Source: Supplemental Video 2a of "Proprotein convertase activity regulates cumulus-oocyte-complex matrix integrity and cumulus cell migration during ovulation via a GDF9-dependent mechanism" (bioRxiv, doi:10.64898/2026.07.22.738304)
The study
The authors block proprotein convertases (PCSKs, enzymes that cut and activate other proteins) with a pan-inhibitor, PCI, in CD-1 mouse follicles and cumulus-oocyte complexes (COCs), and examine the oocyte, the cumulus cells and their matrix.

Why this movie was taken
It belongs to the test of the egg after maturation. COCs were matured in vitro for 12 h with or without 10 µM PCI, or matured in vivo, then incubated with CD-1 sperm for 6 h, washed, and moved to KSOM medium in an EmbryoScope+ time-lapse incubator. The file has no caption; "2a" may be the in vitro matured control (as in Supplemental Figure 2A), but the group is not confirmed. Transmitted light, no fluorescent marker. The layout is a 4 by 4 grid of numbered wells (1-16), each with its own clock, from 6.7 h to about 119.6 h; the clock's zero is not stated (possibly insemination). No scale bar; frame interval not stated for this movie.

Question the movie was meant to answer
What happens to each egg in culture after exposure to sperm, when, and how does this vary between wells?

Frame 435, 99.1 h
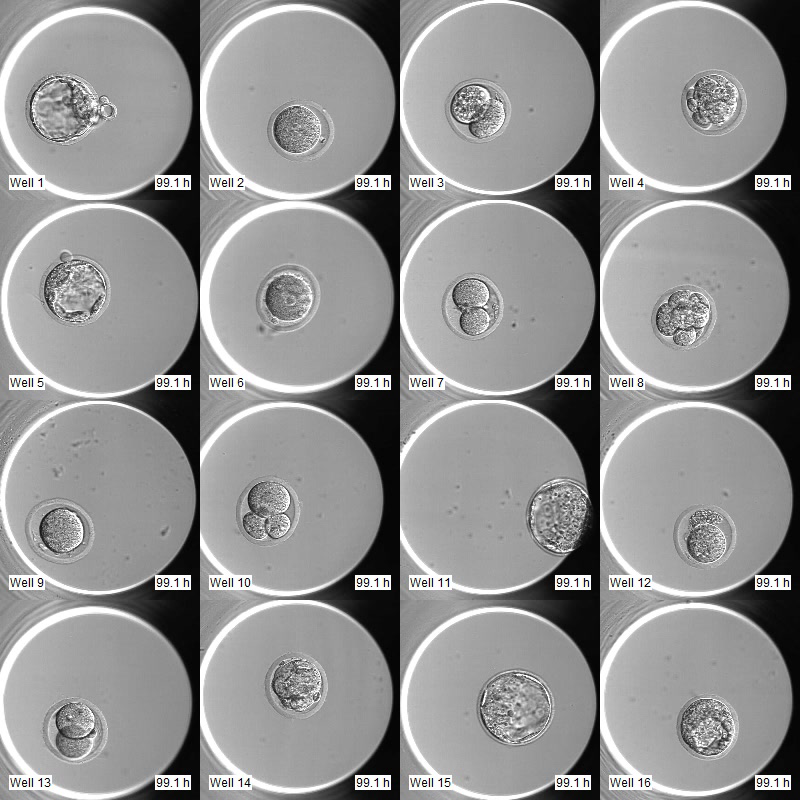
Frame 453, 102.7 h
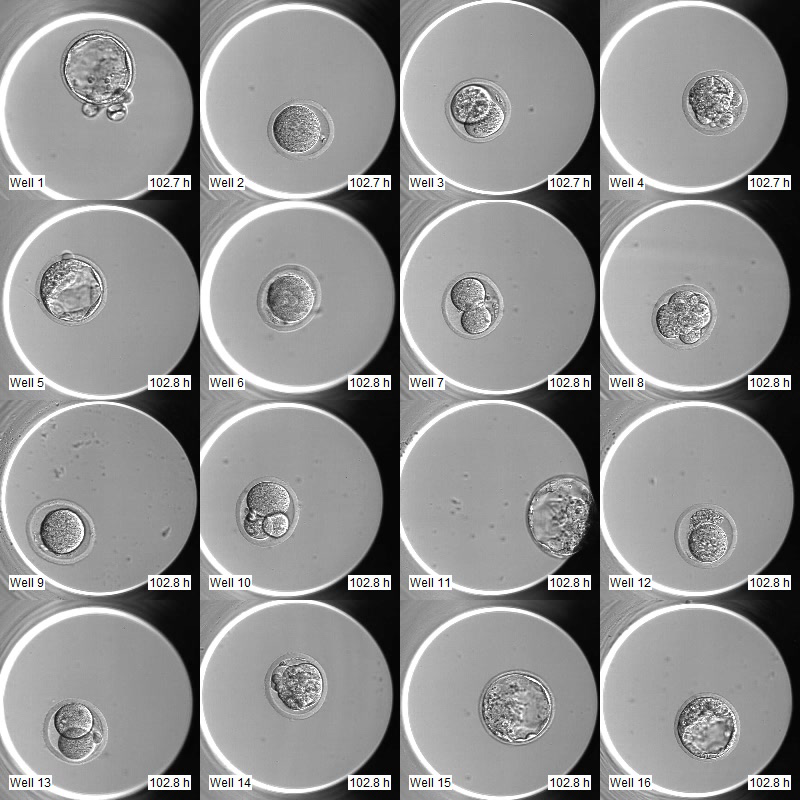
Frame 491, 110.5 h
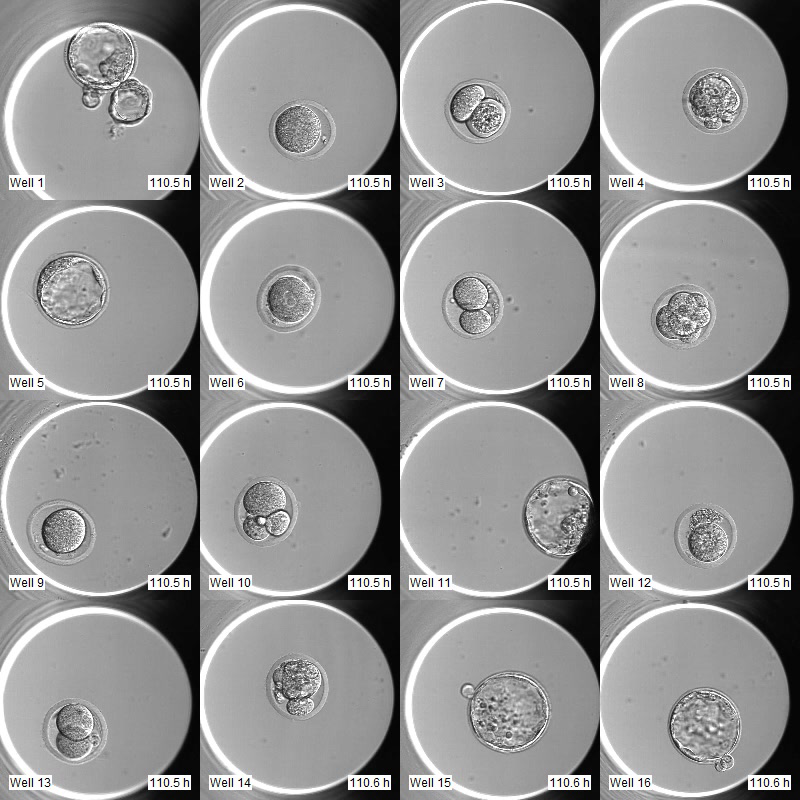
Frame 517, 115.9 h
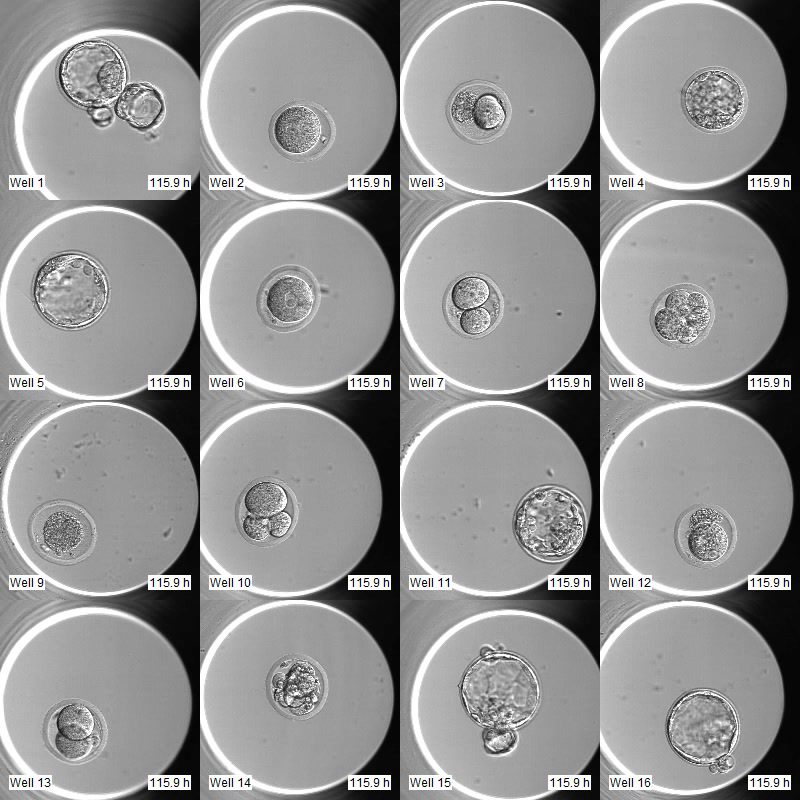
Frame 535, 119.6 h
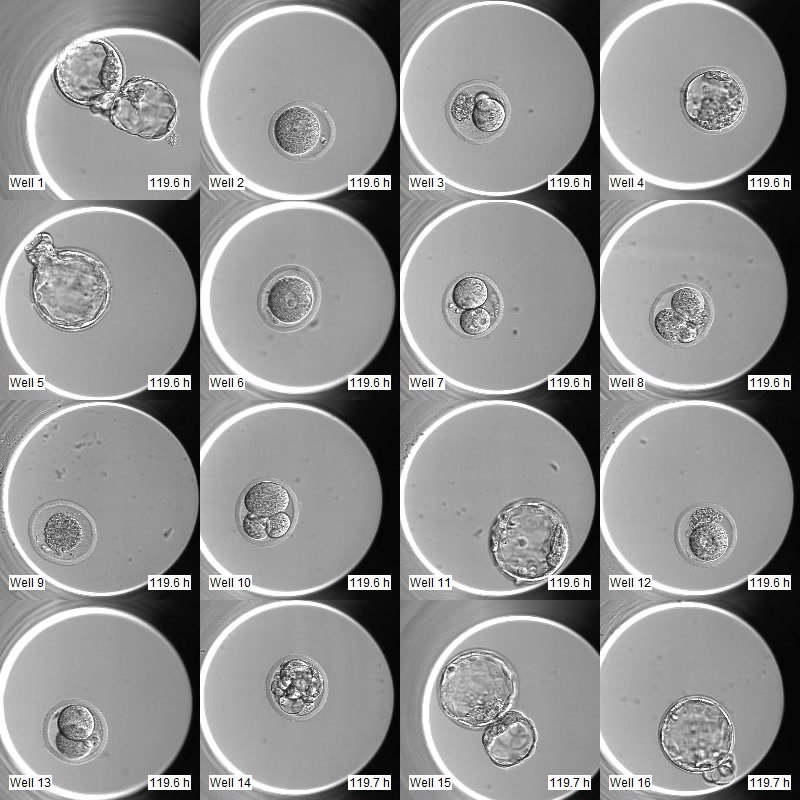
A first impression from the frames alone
Two zona breaches in one blastocyst, with the larger hernia apparently winning. Seen: a small body outside the zona at about 108-110 h is not obvious at 113.2 h. At 115.9-116.3 h a small body appears again at the upper pole while a larger sac grows on the far side. By 119.7 h the sac has enlarged, the embryo draws in from its zona, and the small body is no longer evident. Inference: two openings may share one blastocoel pressure, so fluid and tissue leaving by the wider neck would lower pressure and let the smaller protrusion retract. Lysis or rotation could also remove the small body from view.

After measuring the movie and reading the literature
A blastocyst herniates at three zona sites
One mouse blastocyst pushed small bodies through its shell at two places and then herniated through a third, wider place, after which the small bodies were lost from view; this loss was firm in only one of nine comparable embryos, turning of the embryo explains part of it, and embryos with several hatching sites are already known.

First, the limits: withdrawal cannot be separated fully from rotation in one focal plane, pressure was not measured, and the comparison across embryos went against a general rule.

A blastocyst hatches by swelling against its zona and squeezing out through a gap. The first reader suggested that in well 15 two gaps compete and the wider one makes the smaller hernia retract.

What is seen is richer. A clear vesicle (A) comes through the upper-left zona at 108.1 h and grows while the embryo expands. At 111.5 h the embryo contracts in one frame and A turns to debris. From about 113 h a fresh vesicle grows beside that debris, so 'absent at 113.2 h' is wrong. A tiny third vesicle (C) appears at 113.4 h. The large hernia (B) opens on the far side at 113.8-114.0 h and enlarges about twelvefold in area. A keeps its area for some 0.8 h, then its area outside the zona reaches zero by frame 522; C becomes pointed and is flush by 519.

Is this retraction? In frames 514-519 A mainly shifts inwards at an unchanged fitted diameter, as a turning embryo would give. After 519 the diameter falls from about 15 to 10 px (noisy fits), and later a small dark body lies inside the rim with its tip on the zona. Some true withdrawal is slightly more likely than not (0.55).

The pressure cause is weaker (0.2). The fitted radius falls 4% from 508 to 522, but A recovered after the first and largest fall, and its first loss needed no rival. In well 5 a lone vesicle disappears without a second hernia. Of nine embryos with a small body and a separate large hernia, one (well 15) shows loss with signs of withdrawal, one is possible (in vivo control well 5), and seven kept the small body or second hernia for hours. In vivo well 7 shows directly that rotation can mimic retraction.

The source paper counts hatching embryos (Sup Fig 2) but I found no mention of breach number. Multiple sites in CD1 mice are reported at 3.89% (PMC7015891), emergence at a small hole followed by hatching elsewhere is described (PMC5911372), and preference for the largest opening is cited in PMC3606362. What remains is loss of small hernias as a larger one grows, in one embryo, not found in the open papers searched. The decisive test is two drilled holes of unequal width with a membrane reporter in 3D.

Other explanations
1) Rotation hides A. For: focus change at 514; diameter unchanged to 519; A-B angle in projection shifts (137 degrees at 511, about 170 at 519-521); in vivo well 7 has a body that seems to sink into the embryo at 424-425 and 430-444 and is back outside at 446, similar in size by eye. Against as a full account: fitted diameter falls after 519, no full-size disk is seen over the embryo at 524-536. About 0.4 for most of the effect. 2) Withdrawal unrelated to B, by cell contraction or lysis. For: main well 5 has a body outside at 428-460 that is gone by 464 with no second hernia and no collapse (rotation not excluded there); A's first cycle ended in debris before B existed. About 0.3, compatible with partial withdrawal. 3) Detached debris or polar body throughout. Against: A grows from the zona, bursts and is renewed at one site. About 0.05. 4) General competition rule. Against: 7 of 9 embryos, listed above.

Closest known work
Nearest: PMC5911372 (opened): mouse parthenogenetic blastocysts with a 5 micron drilled hole start to emerge there, stop, and hatch from another place; the same order as A then B, without withdrawal described in what I read. PMC7015891 (passages): 71 of 1,827 (3.89%) hatching CD1 blastocysts had multiple sites; cites small trophectoderm projections; no dynamics. PMC3606362 (opened): multiple laser openings; cites Cohen and Feldberg that embryos with several openings prefer the largest, so the 'winning' part is known. PMC5383253 (passages): embryos with multiple small hatching points recognised and excluded. PMC4682972 (passages): figure-of-eight hatching. Left as new: only the frame-by-frame loss of small hernias as a larger one grows, in one embryo, with withdrawal not separated from rotation.

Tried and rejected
Area outside the circle as a pure size measure: rejected for 514-519, displacement also reduces it. Automatic circle fits: noisy, used only as rough support. In vivo well 7 as a repeat of retraction: rejected, the body returned. Correlations are of trending series from one embryo, not a test of cause. In vivo wells 6, 13, 15 and 16 and the other PCI wells were not followed as time series, so the count of 9 is not exhaustive and wells were picked by eye.

